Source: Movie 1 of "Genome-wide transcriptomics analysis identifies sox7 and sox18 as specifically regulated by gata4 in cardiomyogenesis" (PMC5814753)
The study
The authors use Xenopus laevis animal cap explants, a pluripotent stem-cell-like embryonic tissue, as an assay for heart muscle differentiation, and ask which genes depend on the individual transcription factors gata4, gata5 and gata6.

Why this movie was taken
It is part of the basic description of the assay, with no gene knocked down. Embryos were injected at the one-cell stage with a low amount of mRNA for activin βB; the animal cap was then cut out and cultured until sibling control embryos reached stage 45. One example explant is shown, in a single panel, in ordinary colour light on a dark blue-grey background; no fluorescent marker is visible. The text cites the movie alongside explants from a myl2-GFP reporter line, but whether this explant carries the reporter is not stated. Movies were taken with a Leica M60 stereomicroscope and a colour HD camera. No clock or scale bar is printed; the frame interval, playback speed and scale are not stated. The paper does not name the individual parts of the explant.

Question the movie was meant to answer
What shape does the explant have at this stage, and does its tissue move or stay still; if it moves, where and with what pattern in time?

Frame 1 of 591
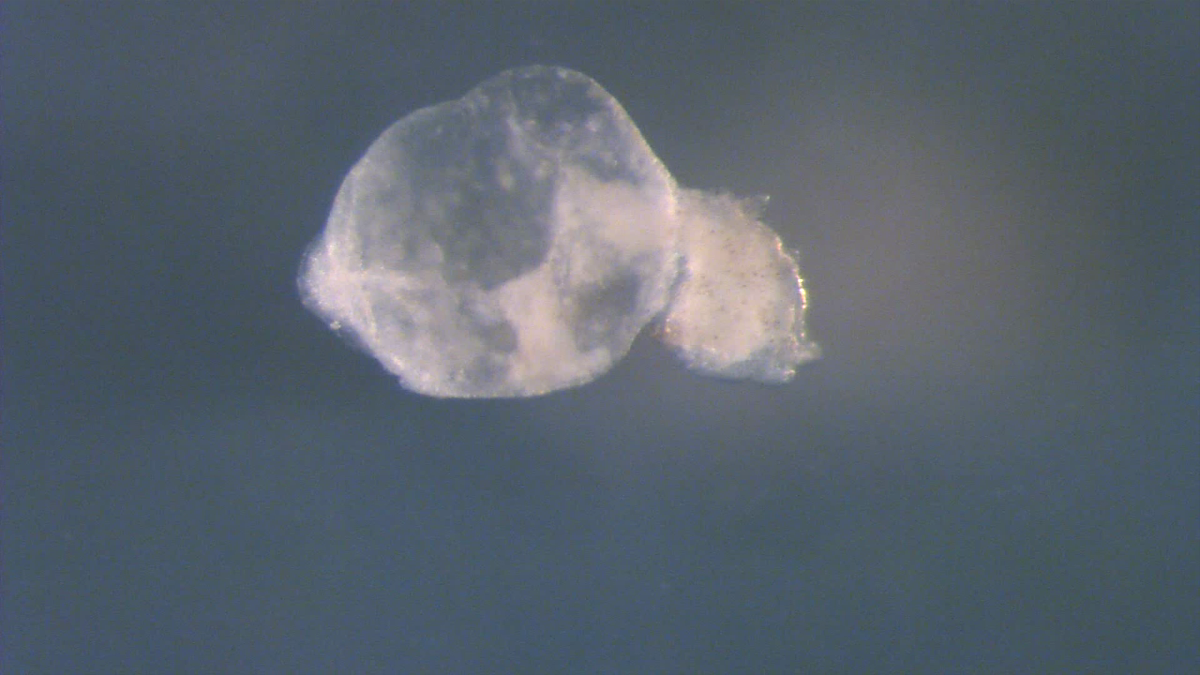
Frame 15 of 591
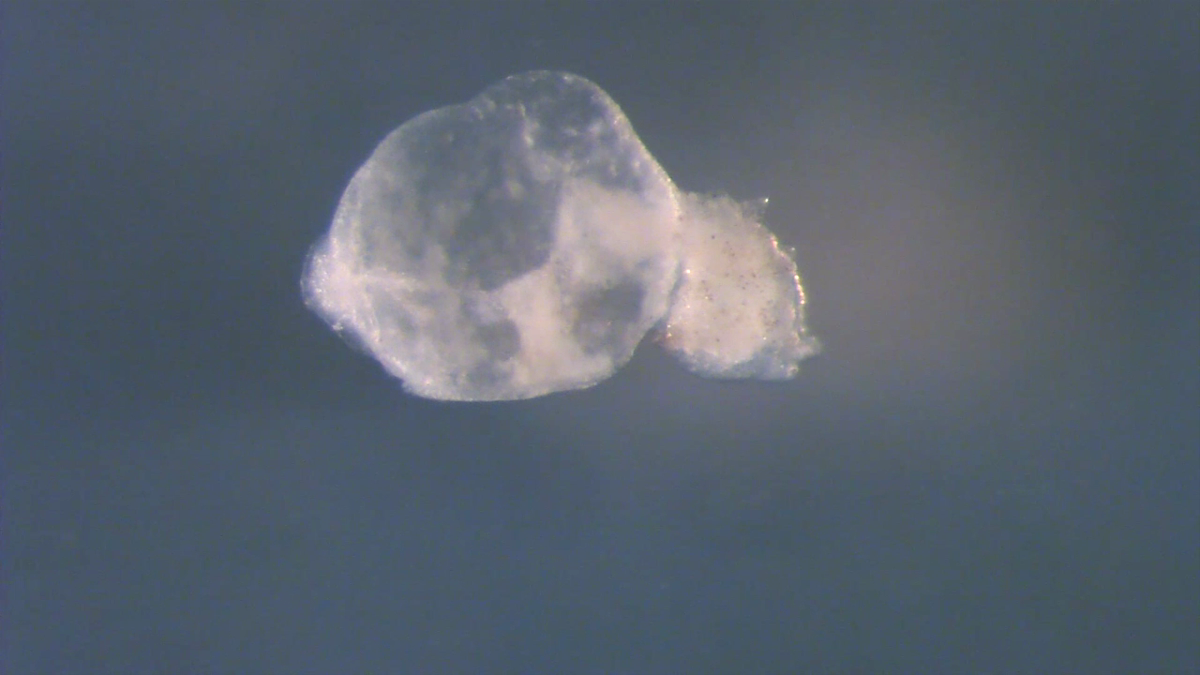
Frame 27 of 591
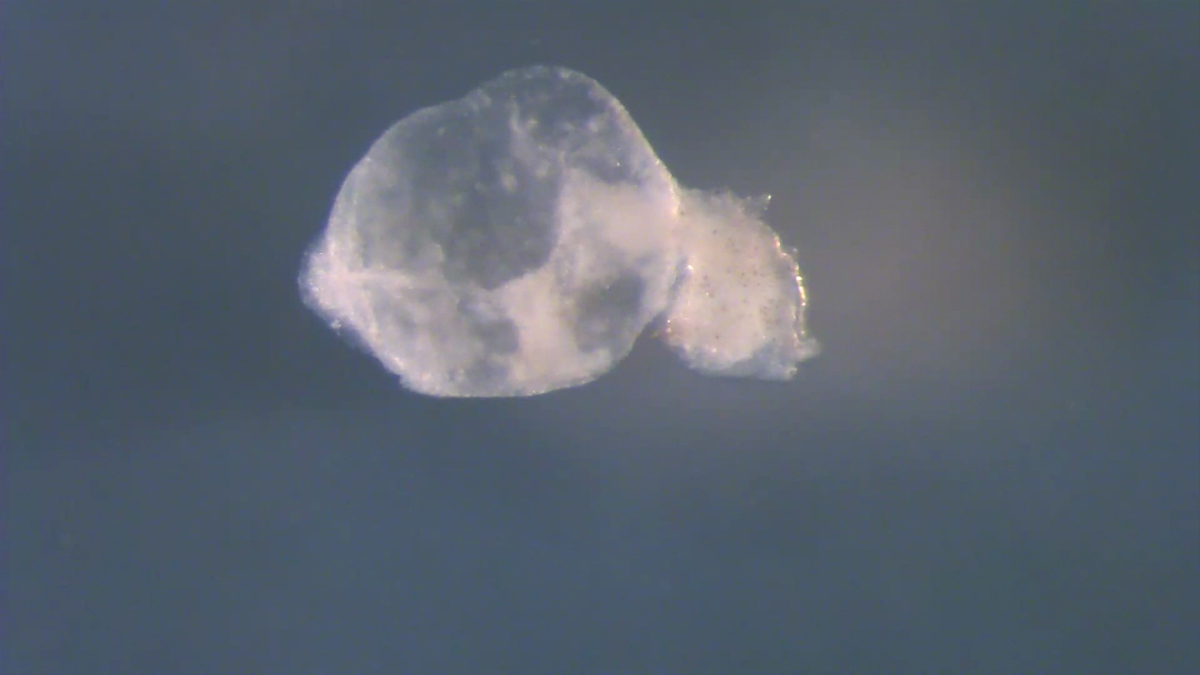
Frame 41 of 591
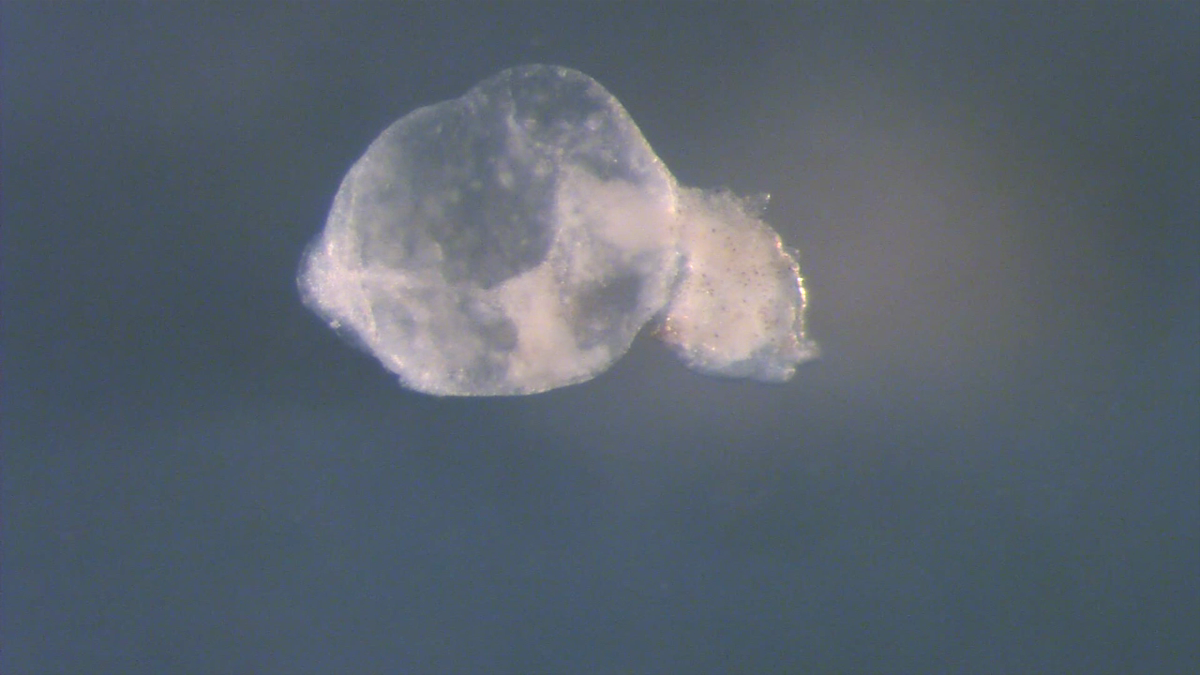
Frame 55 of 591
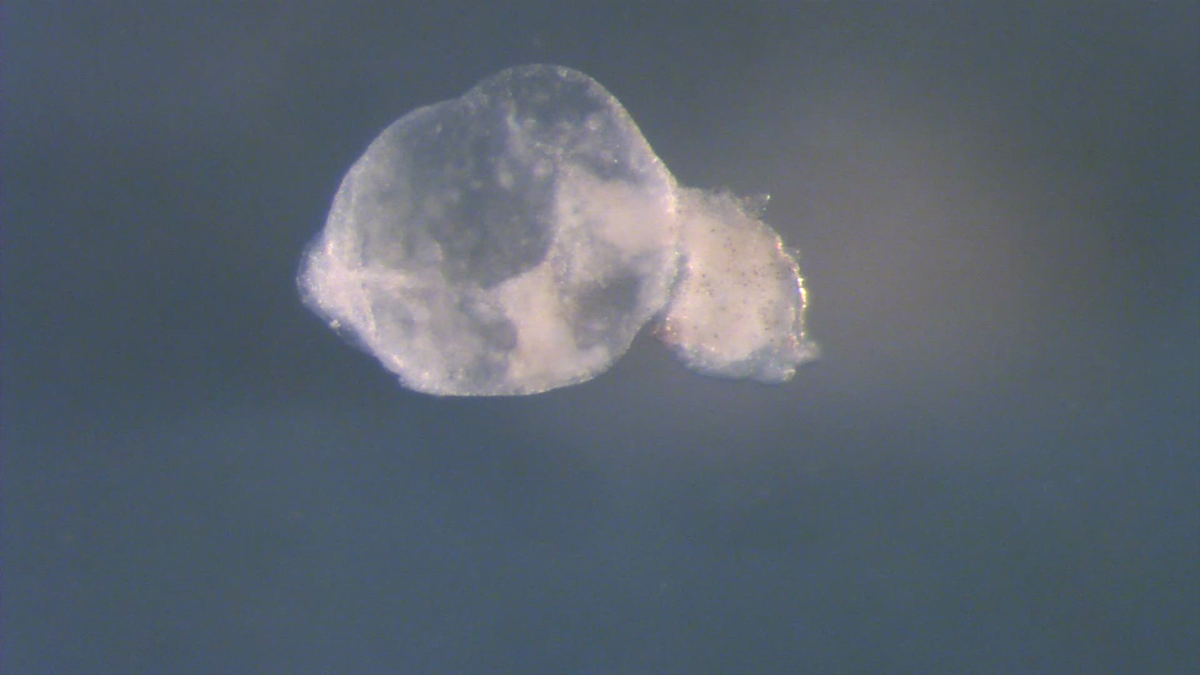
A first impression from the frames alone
Eleven single beats at nearly constant spacing, with no skipped, doubled or failed beat. The kymograph and my earlier timings give eleven strokes with onsets 53–60 frames apart. Excursion at the lower wall stays about the same and there is no clear slowing. Each image persists for about four frames, so much of the spread in intervals may be sampling error, and the true rhythm could be steadier than it looks. A stable interval without nerve, circulation or a formed heart tube suggests one dominant pacemaker, or one well-coupled patch, probably of cardiomyocytes. Skeletal muscle, which activin can also induce, would be expected to twitch less regularly. The movie gives no rate in seconds and no cell identity.

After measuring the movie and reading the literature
Lab-grown frog heart tissue beats very steadily
In one piece of frog embryo tissue turned into heart muscle, eleven of eleven visible beats are single and evenly spaced, as far as the film's coarse timing can show, which is the rhythmic beating the authors made the movie to illustrate.

What cannot be tested comes first. There is no calcium or voltage map, coupling blocker or troponin stain for this explant, and no time base. Pacemaker, coupling and rate therefore stay open. All timing claims concern one explant, 11 strokes and 10 intervals.

The explant is a thin vesicle with an opaque strand and dense patch inside, joined at a neck to a solid lobe. After correction for drift, 7 of 7 regions show 11 of 11 single strokes, with lower-wall intervals of 54-59 frames, mean 56.0. None is skipped or doubled, and the interval does not lengthen. The last stroke reads smaller, probably because the clip ends during its relaxation.

Each image persists about four frames. Onset times alone cannot tell this rhythm from a perfect metronome. Fitting whole beats is finer and gives per-beat shifts of 0.75-0.92 frames in four region sets and 1.28 in the hub, against 0.25-0.43 for a simulated metronome. True variability is thus about 2%, or less if image capture was uneven. The first reader was right that sampling inflates the spread, but a perfectly steady beat is not shown. The clip is not looped.

In the group movies, sites keep different periods in the same dish, which excludes vibration. Intervals are steady in 12 of 13, 13 of 13 and 7 of 10 scored tiles for activin, control-MO and sox7-MO; tiles are not independent explants. Four tiles are uneven, one of them in the activin movie, so the steadiness should not be extended to all explants. Uninjected caps only turn slowly.

Figure 1A appears by eye to be this explant. Figure 1B maps myl2-GFP: brightest in the neck patch, strong in the lobe, weak over most of the vesicle, less uniform than the text's wording. With tnni3 RNA in other caps of this assay, this favours heart muscle; regular timing alone does not. Locking of joined tissue fits one source, entrained sources, or one contracting patch dragging the rest. A small hub-first order is near the image interval and may be mechanical.

The paper already calls the movement rhythmic and counts beating explants. Beating activin-treated or GATA4-injected caps are known, and stem-cell heart clusters show interval CVs of 0.02-0.03. What remains new is a measured interval in one explant. The finding is real and ordinary.

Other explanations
1. Skeletal twitching (about 0.07). Activin can induce skeletal muscle (established knowledge). Against: eleven even 1:1 strokes; bright myl2-GFP in patch and lobe; myl2 and tnni3 RNA in activin caps of the same assay at stage 32. For: no cardiac stain on this explant. The claim that skeletal twitches would be less regular was not tested, so regularity is weak evidence of cell type.
2. Several mutually entrained sources (about 0.18). Cannot be separated from one source here.
3. Several independent pacemakers at nearly equal rate (about 0.05). Against: no slip in 11 strokes, while separate sites in one dish differ more than twofold in period.
4. Looped clip, vibration or repeated frames (<0.02). Repeated frames exist and blur the timing, but loop and vibration are excluded.
5. Ciliary motion (<0.02). Controls turn slowly without pulses; that cilia cause the turning is inferred.

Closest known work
Nearest: PMC5814753 (source, opened): same movie, described as rhythmic; beating explants counted; no interval statistics. What is left as new is only the interval measurement in one explant.
PMC3966229 (review, opened): activin-treated, dissociated and reaggregated animal caps beat, starting when embryo hearts do. Same phenomenon; no interval statistics in passages read.
PMC4798847 (opened): GATA4-injected caps can give beating tissue; transplanted reaggregates make secondary heart-like structures with rhythmic beating. It says such features do not commonly occur in GATA4-injected caps cultured in vitro. Differs: GATA4, not activin.
PMC6773847 (opened): beating human stem-cell clusters have interval CV 0.020 (hESC) and 0.030 (hiPSC). Similar regularity without nerve or circulation; other species, electrical recording.
PMC11406323 (opened): tadpole heart rate, no explants. PMC4259525 and PMC6411699 (opened): no passage matched 'beating' or 'rhythm'/'rhythmic'.
PMC4710702 (abstract only): calcium synchrony in cardiomyocyte clusters.

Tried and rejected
The first edge tracker locked onto internal borders and was discarded. Shifts against one fixed median image gave a false rise and fall of amplitude from drift; drift-following tracking removed it. Flow divergence was noisy, with spurious vectors in empty background, and is not used. Pixel spectra were too coarse for the group movies and were replaced by tile traces. The lobe delay of about 10 frames in a check used another motion axis and is not claimed as conduction. Strand length changed by only about 1%, so active shortening of the strand itself is not claimed.
Positive control: tile traces expose uneven beating where it exists: sox7-MO tiles with CV 0.35, 0.14 and 0.11, and one activin tile with 97, 51, 50 (CV 0.41). That activin tile also counts against saying all activin explants beat regularly.

